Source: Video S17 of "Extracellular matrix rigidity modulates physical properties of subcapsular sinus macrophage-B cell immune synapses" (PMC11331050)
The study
The authors enrich subcapsular sinus macrophages (SSMs), antigen-presenting cells, from C57BL/6 mouse lymph nodes, culture them on collagen I-coated substrates of different rigidity, and study how they present immune complexes (ICs, antibody-antigen complexes) and interact with naive mouse B cells.

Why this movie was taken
It is the live-cell imaging of B cells added to SSMs on each substrate. Five panels, left to right: glass, then polyacrylamide gels of 180, 24, 16 and 2 kPa (stiff to soft). Green: B cells loaded with the dye Cal-520, also used to track them. Magenta: SSMs labelled with Cy3B-ICs. A grey transmitted-light-like background is also visible, but is not described. Imaged at 37°C at a single plane, one frame every 20 s, 80 frames (about 26 min); the time between adding B cells and the first frame is not stated. The caption gives the scale bar as 5 µm, but this looks small for the size of the B cells, so treat it with caution.

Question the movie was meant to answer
How do B cells move and make contact with SSMs on each substrate, and does this differ between substrates?

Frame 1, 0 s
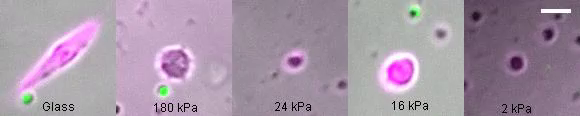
Subcapsular sinus macrophages line the lymph node where lymph enters. They capture immune complexes through Fc and complement receptors and, being poorly phagocytic (PMC6413714), keep much of this antigen intact at the surface. In lymph nodes, naive B cells crawl over them, sampling or collecting complexes through the B cell receptor or complement receptors. The experiment asks whether the stiffness under the macrophage, sensed through its adhesions to collagen and its actomyosin, changes these encounters. Cal-520 tracks B cells but also brightens with cytosolic calcium, an early result of receptor signalling.

At the start, the macrophage on glass is stretched into a spindle, as expected of a cell pulling on well-anchored adhesions, and carries Cy3B-IC along its length; a B cell already sits at one tip. On 180 kPa the macrophage is rounded, with a B cell about half a cell diameter away. The 16 kPa macrophage is also round yet rich in IC, so spreading is not needed to hold antigen; its Cal-520-bright B cell is still separate. The central cells on 24 and 2 kPa are small and round to oval, without a bright B cell nearby. The 24 kPa cell carries clearly more Cy3B-IC than its dark neighbour, the 2 kPa cell only modestly more, so its identity is less sure; the dark neighbours could be dim B cells or other cells. Background signal varies between panels, so IC loads cannot be ranked, and one cell per substrate cannot establish a stiffness effect.

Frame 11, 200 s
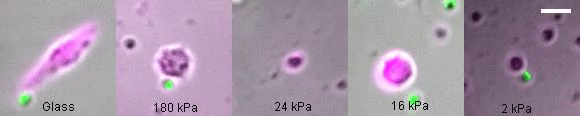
B cells are still finding macrophages, partly by being carried to them. On 2 kPa a B cell appears at 100 s and lies against the small central cell by 120-140 s, where it stays. It covers about three cell diameters in 20 s, too fast for ordinary lymphocyte crawling, so fluid flow or settling probably delivered it; adhesion or receptor binding to IC could then hold it. This also shows that soft substrate does not prevent contact.

On 180 kPa the B cell closes on the macrophage within 20 s and remains at its margin, while the macrophage's edge becomes more scalloped, probably through actin ruffling. A dim cell passes in steps, resting from 40 to 100 s without touching the macrophage, so it probably sticks briefly to the substrate.

The B cell on glass keeps its place at the spindle tip, but its Cal-520 climbs about one and a half times between 80 and 180 s. The other B cells already at rest do not brighten, so a calcium transient is possible, though focus could contribute. On 16 kPa the first B cell moves away and comes to rest by 120 s, but another appears near the IC-rich macrophage at 200 s, without clear contact. The 24 kPa cell remains unvisited. Contact is not yet followed by a sustained Cal-520 rise, so touching cannot be equated with receptor signalling.

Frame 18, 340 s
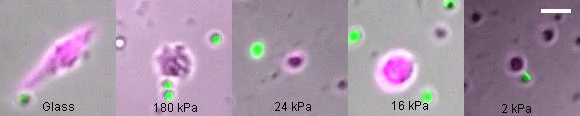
B cells keep arriving at the macrophages, but few engage them. On 180 kPa, a labelled B cell and a dim cell drift past in the same direction. The labelled one covers roughly a cell diameter every 20 s, well above the 8 µm or so per minute that naive B cells average in follicles (PMC9627044), so it is probably carried by flow. The dim cell rests until 240 s while the labelled one moves, so pauses reflect brief adhesion rather than pulsing flow. The B cell at the macrophage margin holds its place, so it is probably adherent, although it sits on the upstream side, where flow could also press it. By 340 s a second B cell has stopped against that B cell rather than against the macrophage.

On 24 kPa a B cell appears between 220 and 240 s, probably settling from above. It comes close without evident contact, moves off by 260 s and then stalls. The B cell near the IC-rich 16 kPa macrophage slides about a cell diameter aside and also nearly stalls, clear of the margin, so abundant antigen alone does not ensure capture. The 2 kPa pair is unchanged.

On glass, the macrophage's far end pulls in and its process toward the B cell narrows as its body bunches up, probably by actomyosin contraction, yet contact persists. That B cell's Cal-520 falls to less than half its 180 s peak, so its brightening was transient, through calcium or focus change.

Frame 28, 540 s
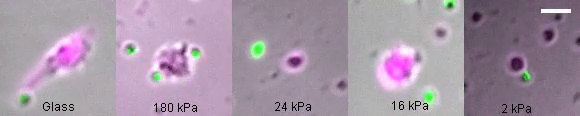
On 180 kPa, B cells now explore the macrophage rather than simply docking. The B cell that had stopped against its neighbour proves to have only paused there: it reaches the macrophage margin by 400 s, then follows its contour up the far flank by 540 s. The original B cell slides the other way after about 480 s. Such surface scanning could sample displayed IC, but flow dividing around the macrophage could also roll weakly attached cells along both sides. A third B cell slows steadily and comes to rest by 520 s about two cell diameters from the macrophage, so a B cell can stop here without touching it. The macrophage becomes angular and ruffled, probably through actin remodelling, though B cell contact need not be the cause.

The 16 kPa macrophage also becomes ragged from about 400 s with no B cell attached, while one arcs past and leaves, so edge activity does not require contact. On glass the end away from the B cell has largely retracted and the body bunches further, while the B cell stays at the thinning process. The 24 and 2 kPa cells are unchanged. Cal-520 shows no clear sustained rise in the touching cells.

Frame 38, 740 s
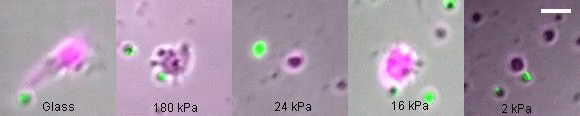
B cell contacts are proving reversible: one ends on 180 kPa while another begins on 16 kPa. The B cell that had followed the 180 kPa macrophage's flank reaches its far corner by 580 s, separates by 600 s and has left by 680 s. It departs at about a cell diameter per 20 s, suggesting that weak attachments gave way and flow carried it off. The original B cell creeps along the near margin and remains, so it is probably held more firmly. The macrophage extends short spikes, probably actin-rich protrusions or retraction fibres. The third B cell stays at rest, away from it.

On 16 kPa, one B cell sweeps past the IC-rich macrophage; another enters at 680-700 s and is against its margin by 740 s, too recent to call stable. On 2 kPa a second B cell approaches without joining the established pair.

The glass contact persists while the macrophage body keeps ruffling; 24 kPa is unchanged. The glass B cell's Cal-520 jumps for a single frame at 640 s and brightens again at 740 s, while other B cells at rest stay steady. This could be calcium flicker or focus change; the remaining contacts show no clear rise, so durable attachment need not mean strong receptor signalling.

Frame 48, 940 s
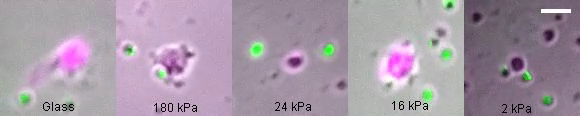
The small cell on the softest substrate gains a second visitor while the IC-rich 16 kPa macrophage keeps its own, so B cells are held at both low and high Cy3B-IC label. On 2 kPa, the B cell that had been approaching comes to rest beside the central cell by about 800 s, on the same lower side as the B cell held since 140 s but apart from it. On 16 kPa, the B cell at the lower margin keeps its place. Its Cal-520 fades out at 940 s as this field shifts slightly, probably in focus, but its dark body remains, so the dye loss is not detachment. Another B cell passes that macrophage at over half a diameter per 20 s and skirts a dim cell without stopping; by 940 s a brighter B cell is behind it.

On 24 kPa, a new B cell nears the unvisited macrophage at about a cell diameter per minute, compatible with crawling but also with slow drift.

The 180 kPa macrophage spreads more irregular protrusions around its retained B cell, probably by actin remodelling. On glass, the process fades further, yet its B cell stays and its Cal-520 flickers, brightest at 860 s; a second B cell enters below. The other contacts show no rise.

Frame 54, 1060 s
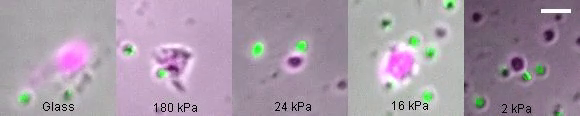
The 24 kPa macrophage finally receives a B cell, and this encounter looks like capture. The B cell advances about half a diameter per 20 s, touches at about 1000-1020 s, rounds to the macrophage's upper flank and nearly stops by 1060 s. Slowing on contact suggests adhesion or receptor binding to IC, though steric blocking is possible. Its Cal-520 was already bright, so contact brings no evident calcium rise.

On 16 kPa, the B cell at the lower margin holds, its weak Cal-520 returning by about 1060 s. One B cell nears the upper margin and another follows its path, while a dimmer one passes without touching. The shared direction favours drift over independent searching.

On 2 kPa, both attached B cells stay and a third approaches one of them. The 180 kPa macrophage flattens and extends a long process, probably by actin remodelling, keeping its B cell. On glass, ragged protrusions spread beneath the body as a second B cell lingers nearby; the tip contact persists.

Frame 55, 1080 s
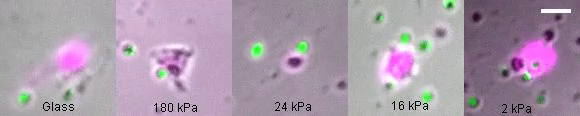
The soft-substrate cells are suddenly joined by a large Cy3B-IC-rich body. On 2 kPa it is absent at 1060 s, yet by 1080 s it overlaps the edge of the small central cell and is about three times its diameter. Macrophage spreading or IC release could hardly build this in 20 s, and the central cell keeps its shape and place. More likely, a loosely attached or floating IC-loaded macrophage, or an IC aggregate, drifted in; its soft outline suggests it lies partly out of focus. Its strong label also makes it less certain that the weakly labelled central cell is the macrophage, as earlier notes assumed.

Both B cells below the central cell hold through this arrival. The third B cell is probably the Cal-520 spot showing through the IC-rich body, which lies on its path toward the central cell; the dim cell farther below had entered separately by 1060 s. Overlap in one plane does not prove contact with antigen.

On 16 kPa, three B cells shift together, one skirting the macrophage's upper margin, again favouring drift. The 24 kPa B cell stays put, supporting capture. The glass and 180 kPa contacts persist.

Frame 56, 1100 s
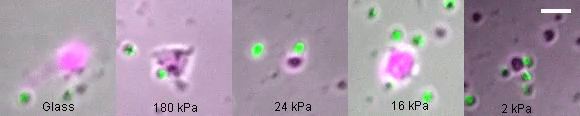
The IC-rich body on 2 kPa was only passing through: it is gone by 1100 s, having been visible in a single frame. This fits a floating IC-loaded cell or aggregate carried by flow, and argues against a stable attachment. It leaves no obvious Cy3B-IC on the central cell or the B cells, so the stronger label on that cell at 1080 s was probably glow from the body, and no antigen transfer can be inferred.

The B cells outlast it. The two below the central cell hold, while a third now lies against that cell's upper flank, where the Cal-520 spot seen within the body was heading. A further, dimmer B cell lines up beneath one of the lower pair; this is the dim cell seen farther off, touching its neighbour at most.

On 16 kPa, the three upper B cells again shift together, while others stay still, including the one at the lower margin, so only weakly held cells seem to drift. The 24 kPa B cell slides slightly along its macrophage without letting go. The glass and 180 kPa contacts persist.

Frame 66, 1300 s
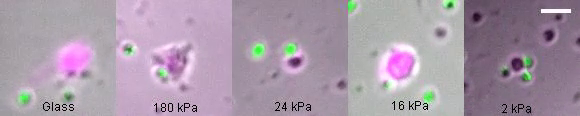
Drift now clears the loosely held B cells and leaves the attached ones. On 16 kPa, the B cells along the IC-rich macrophage's upper side move off in the same direction and the last lingers at the edge of view at 1300 s, so proximity to abundant Cy3B-IC did not hold them. The B cell at its lower margin, by contrast, has now stayed for more than nine minutes. The macrophage's ragged edge smooths from about 1120 s with that B cell still in place.

On 2 kPa, the dim passing B cell slips along the cluster and reaches the edge of view by 1220 s, while the three around the central cell hold. Another small Cy3B-IC-rich object grazes that edge at 1200 s, so free IC-bearing material probably still drifts through. On 24 kPa, the B cell slides about a cell diameter across the macrophage's upper flank by 1140 s, then stops: a mobile but retained attachment, probably through adhesion or receptor–IC bonds.

The 180 kPa macrophage remodels into a more triangular outline, probably by actin-driven protrusion and retraction, without shedding its B cell. On glass the process is now so faint that continued tip contact is uncertain, though the B cell has not moved. Its Cal-520 still flickers; elsewhere retention brings no clear rise.

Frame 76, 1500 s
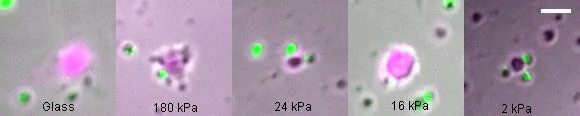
Nearby B cells again split into drifters and retained cells. On glass, a Cal-520-bright B cell, absent at 1360 s, is below the macrophage at 1380 s and on the other side of its IC-rich body at 1400 s, a jump of several cell diameters if it is the same cell. It then leaves at about two-thirds of a diameter per 20 s. Such speed fits a suspended cell carried by flow, and closeness to Cy3B-IC did not hold it. The dark protrusions beneath that macrophage largely disappear, through retraction or focus change.

On 24 kPa, the macrophage gains a second visitor: a dimmer B cell enters by 1400 s, slows on approach and lies against the flank by 1500 s. This could be early adhesion or simple blocking, and is too recent to call capture. The first B cell stays put.

On 16 kPa, new B cells arrive and stall short of the macrophage, one of them against a bright B cell already resting there; the lower-margin B cell stays. The 180 kPa macrophage becomes more jagged, probably through actin remodelling, while keeping its B cell. The 2 kPa cluster is unchanged. Cal-520 still shows no clear contact-linked rise.

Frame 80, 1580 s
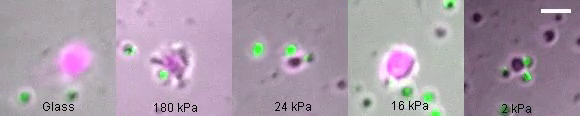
A B cell on 16 kPa now approaches the IC-rich macrophage. It separates from a brighter neighbour, which stays put, and covers a little over one cell diameter in 80 s. By 1580 s it is within about a diameter of the macrophage's lower margin, without clear contact. That pace suits crawling, but it heads the same way as the cells that drifted past earlier, so slow flow past an anchored neighbour explains it equally well. The B cell already at the lower margin remains.

On 24 kPa, the second B cell holds its place at the macrophage's flank for the whole interval, making early adhesion more likely, though blocking remains possible. The 180 kPa macrophage reshapes its processes, probably through actin turnover, and keeps its B cell. On 2 kPa, a dim B cell passes below the unchanged cluster. On glass, the last dark protrusion beneath the macrophage fades, through retraction or focus change.

By this final frame, B cells remain beside the central cells on soft and stiff substrates without a clear Cal-520 rise on contact, so one field per substrate reveals no simple stiffness trend.

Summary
Subcapsular sinus macrophages hold immune complexes where B cells can sample them, and this movie shows B cells meeting such cells through drift, slow movement and selective retention. On glass, a spindle-shaped macrophage with a B cell at its tip at 0 s pulled in its far end, gathered its Cy3B-IC into a rounded body and nearly lost its visible process by 1580 s. On 180 kPa, a B cell stayed at the macrophage margin from 20 s, while another followed the flank and left by 680 s. The macrophage became increasingly ragged. On 24 kPa, one B cell arrived at 1000-1020 s and a second by 1500 s; both stayed. On 16 kPa, one B cell stayed at the IC-rich macrophage's lower margin from 740 s, while several others passed. On 2 kPa, B cells joined the central cell by 140, 800 and 1100 s and stayed. New contacts brought no clear sustained Cal-520 rise; only the glass B cell's Cal-520 rose and fell repeatedly, so receptor signalling was not established.

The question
The movie answers partly. B cells reached the margin of the central cell on every substrate (glass, from 0 s; 180 kPa, 20 s; 2 kPa, 140 s; 16 kPa, 740 s; 24 kPa, about 1000 s). Movement ranged from rapid, drift-like passage to slow approach, sliding along margins and prolonged arrest. On every substrate at least one B cell that settled at the margin was still beside the central cell at the end, or, on glass, still at its original site; the one clear departure after settling was on 180 kPa. This gives no stiffness trend. A substrate effect cannot be judged: each substrate has one field, arrivals are uneven, flow is likely, and a single plane cannot prove contact. The 24 kPa cell carries clearly more Cy3B-IC than its dark neighbour, but the weakly labelled 2 kPa cell may not be a macrophage.

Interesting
1. B cells also came to rest away from macrophages: on 24 kPa from 260 s, on 180 kPa from 520 s, two on 16 kPa and a second one on glass. The glass tip B cell also kept its place after the process faded. B cells may stick to the substrate, so arrest need not mean macrophage binding. Confidence: high for the arrests, moderate for the cause. Test: add B cells to macrophage-free substrates, with and without integrin blockade.

2. The glass macrophage concentrated Cy3B-IC as it rounded, while its B cell's Cal-520 rose about 1.5-fold by 180 s, fell by more than half and flickered again from 640 s. Rounding could reflect contraction, internalisation or detachment; the flicker could be calcium or focus. Confidence: high for the changes, though focus softens in this field, and low for the causes. Test: z-stacks with a membrane marker, surface quenching of Cy3B, myosin inhibition, and a ratiometric calcium dye.

3. The 16 kPa macrophage turned ragged from about 400 s, over five minutes before a B cell attached, and smoothed again from about 1120 s with that B cell still in place. Its edge activity therefore does not track contact, and may be intrinsic, perhaps actin-driven, or a response to imaging. Confidence: high for the timing, low for the cause. Test: image F-actin without B cells and at lower light doses.

